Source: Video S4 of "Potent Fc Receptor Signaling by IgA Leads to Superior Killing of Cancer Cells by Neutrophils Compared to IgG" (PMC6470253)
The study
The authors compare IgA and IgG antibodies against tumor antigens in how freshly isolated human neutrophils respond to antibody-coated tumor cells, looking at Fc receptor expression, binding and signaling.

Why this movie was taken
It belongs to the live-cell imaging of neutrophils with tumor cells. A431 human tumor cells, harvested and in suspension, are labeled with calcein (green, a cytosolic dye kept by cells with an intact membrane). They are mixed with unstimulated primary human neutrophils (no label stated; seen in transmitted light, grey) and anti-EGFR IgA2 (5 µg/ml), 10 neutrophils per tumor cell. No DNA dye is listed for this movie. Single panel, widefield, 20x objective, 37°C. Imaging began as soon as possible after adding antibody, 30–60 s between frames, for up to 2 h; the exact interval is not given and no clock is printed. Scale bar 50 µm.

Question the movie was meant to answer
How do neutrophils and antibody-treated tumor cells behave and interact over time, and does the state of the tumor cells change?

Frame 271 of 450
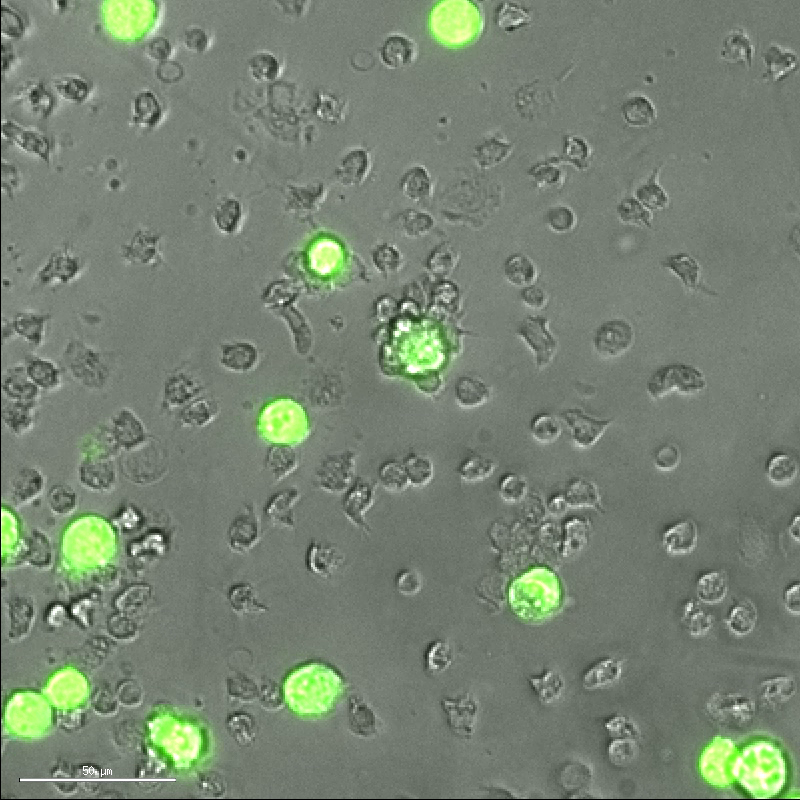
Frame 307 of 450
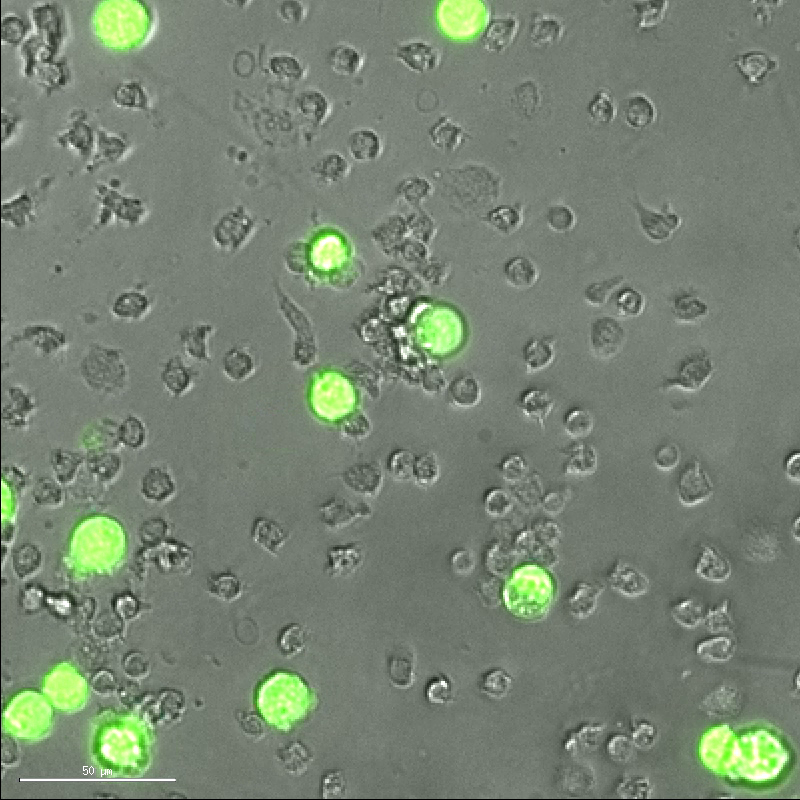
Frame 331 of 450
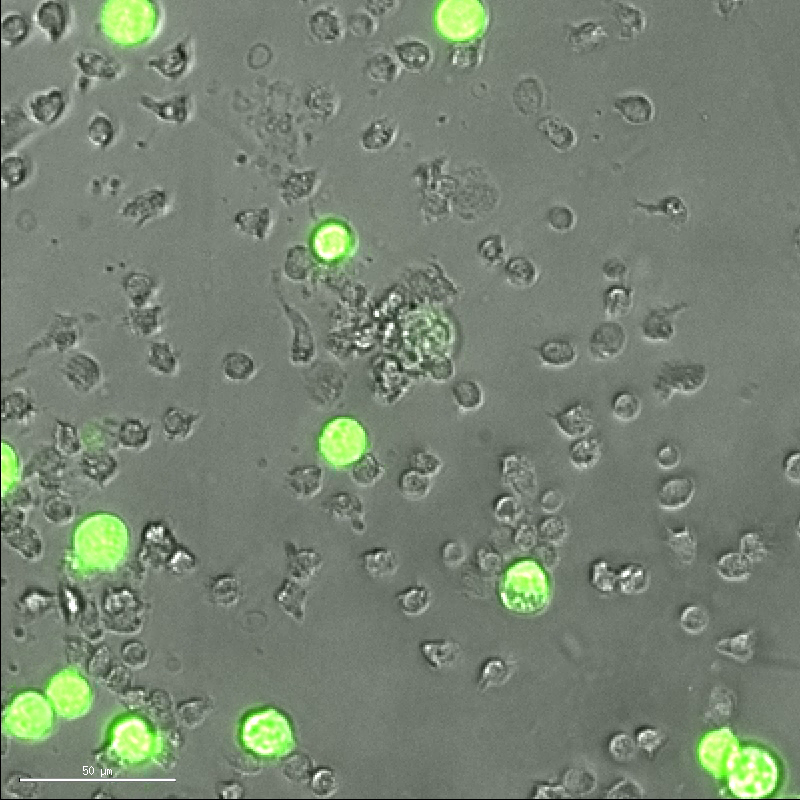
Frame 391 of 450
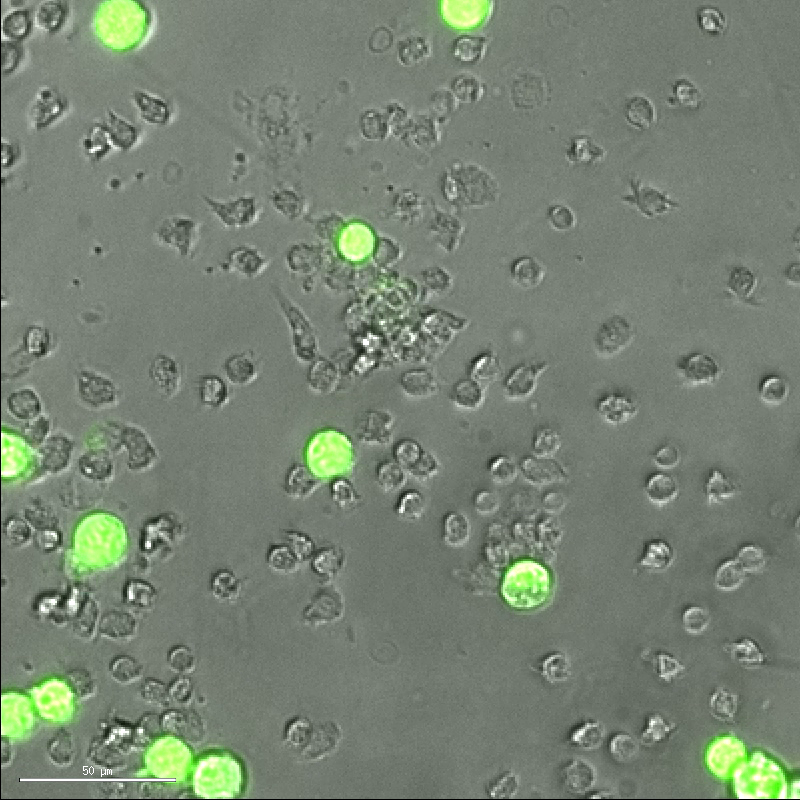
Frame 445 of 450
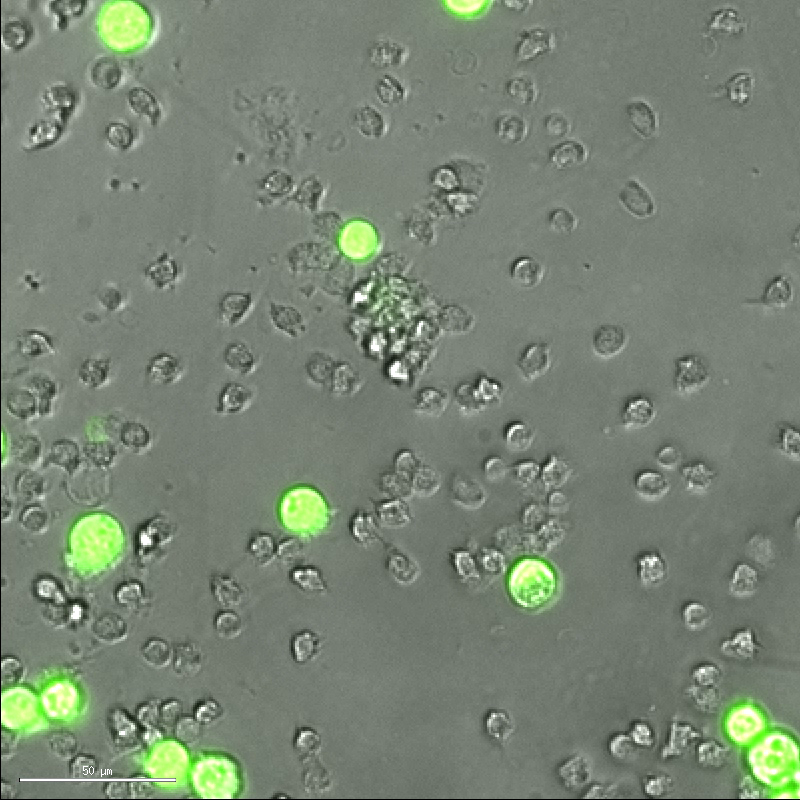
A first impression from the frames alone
Residual calcein survives as small rings and specks long after membrane failure. Seen: bulk dye is gone by 331, yet faint calcein persists for over 100 file frames (about 19 time points), in ring-like patches around 368-391 and specks by 445. Established: a small soluble dye should leave an open cell quickly. Inference: the residue is probably in closed compartments (resealed vesicles, organelles or ingested fragments) or bound material. Rings near neutrophil size would fit tumor remnants pressed around invading neutrophils, or labeled material near neutrophil surfaces. The two predict different fates: trapped debris versus uptake.

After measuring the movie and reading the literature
Killed tumor cells often keep faint green residue
In three of five filmed killings, a tumor cell attacked by neutrophils lost most of its green dye within minutes but left a faint green patch for at least 14 time points; the reported "rings" could not be shown to be dye.

Two tests the claim needs cannot be run here: optical sections with a neutrophil label, to say whose compartment holds the dye, and a DNA dye, to show membrane failure in this movie. One test came out against generality: of five deaths followed, one left no residue.

A target in a neutrophil clump falls from 56.7 to 13.2 display units between frames 322 and 334. Every image is repeated six times and the supplement dates this event in one-minute steps, so the loss takes about two minutes. A patch near 10 units then remains for all 20 remaining time points without clear decline. Neutrophil areas away from targets read about zero and those near bright cells about 1. Live cells are clipped, so the retained fraction is unknown.

Three of five deaths behave this way. In Video 5 one A431 cell drops from 174 to 35 in a step and stays near 20 for 24 time points; in Video 3 one EL4-CD20 cell leaves a spot for about 15. In Video 1 the left cell reaches background within four frames of its fall and the right keeps a weak signal. Video 2, IgG without lysis, offers no death but shows no persistent stray green. These five are the clear cases, not a census.

The rings are not supported. The green is a smooth patch, while the rings lie in the grey image; the two do not correlate in 10 of 10 frames. Compression could hide weak rings, so they are unproven rather than excluded.

The likeliest reading, about 65%, is incomplete release: some calcein stays in or on the collapsed remnant. The residue begins as the ghost and stays one dominant patch in the clump. But small satellites appear in 3 of 20 time points of the main movie and 7 of 24 in Video 5, and in Video 3 green from one cell becomes scattered among neutrophils. Uptake of part of the dye therefore stays open, at about 25% as the main source, and Fc-receptor transfer into neutrophils is established. The first reader's two alternatives, trapped debris and uptake, cannot be separated by this movie.

The source paper shows the faint ghosts in Fig S1B without comment. The nearest opened paper, PMC4619620, already reports calcein entrapped in debris after NK lysis. What is left is the same behaviour with neutrophils and IgA, so interest is low. A green speck in a clump is not by itself evidence of a live target or of trogocytosis.

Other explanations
1) Uptake by neutrophils, about 25% as main source; a share is quite possible. For: Video 3 f184-244 green scattered among clumped neutrophils, by eye; satellite patches in main f364, 376, 382 (3 of 20 time points, up to about 35 px away) and in Video 5 in 7 of 24 time points, about 26 px from the patch; Fc-receptor transfer into neutrophils is known (PMC3777198). Against: residue starts as the ghost; in the time points scanned in main (20) and Video 5 (24) no patch was seen travelling away (limit: pieces below 60 px or 10 units are missed).
2) Slow leak from a partly open membrane, about 7%. For: Video 1 right cell falls 37 to 8.7 over f45-50; Video 5 loses about 15% after its third point. Against: flat main trace.
3) Spill, autofluorescence or gain, about 3% for the patch. Against: neutrophil areas near zero and the no-green time point.
4) For the apparent rings and fine specks alone: grey texture under low-resolution colour, about 75%; not excluded that weak rings were lost in compression.

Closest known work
Nearest: PMC4619620 (opened). NK killing of calcein-loaded targets: necrosis-like CHP134 lysis releases most dye while a minute quantity stays entrapped as a green hue in debris; K562 apoptotic bodies keep it 4 h. Same: bulk release plus lasting residue. Left as new: only that the killers are neutrophils with IgA, and a time course; no new mechanism.
PMC3777198 (opened): Fc-receptor trogocytosis moves CD8 into neutrophils; supports uptake, but a membrane protein, not calcein.
PMC10742634 (opened): neutrophil trogocytosis of tumor membrane dye by flow cytometry; nothing on residue in passages read.
PMC13605220 (passages): IgA neutrophil swarming with CFSE-labeled SKBR3; no residue reported in passages read.
PMC4589801 (search abstract only): intact vesicles hold calcein.

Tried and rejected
Green rings: null correlation in 10 of 10 frames, with the codec limit above. Spill/autofluorescence: rejected by controls. Automatic death finder: unusable alone, since it also flags moving cells and the no-green frame of Video 5 (f64); I kept only the deaths clear by eye and by trace, so 5 is not a full census, especially in Video 3. The gradual Video 3 case (f178-244) is described but not counted. Fixed-coordinate neighbour check in a check missed its cells; a check ran out of memory and was redone. Video 1 right-cell residue (max 7-12, f50-70) may include red-channel compression, though the equally red left cell reads 2.5-4.5. Video 2: detached 60-120 px patches at 6-7 units at f75, gone by f99, near the floor of that measurement. An earlier draft's claim that green never separates was too strong.

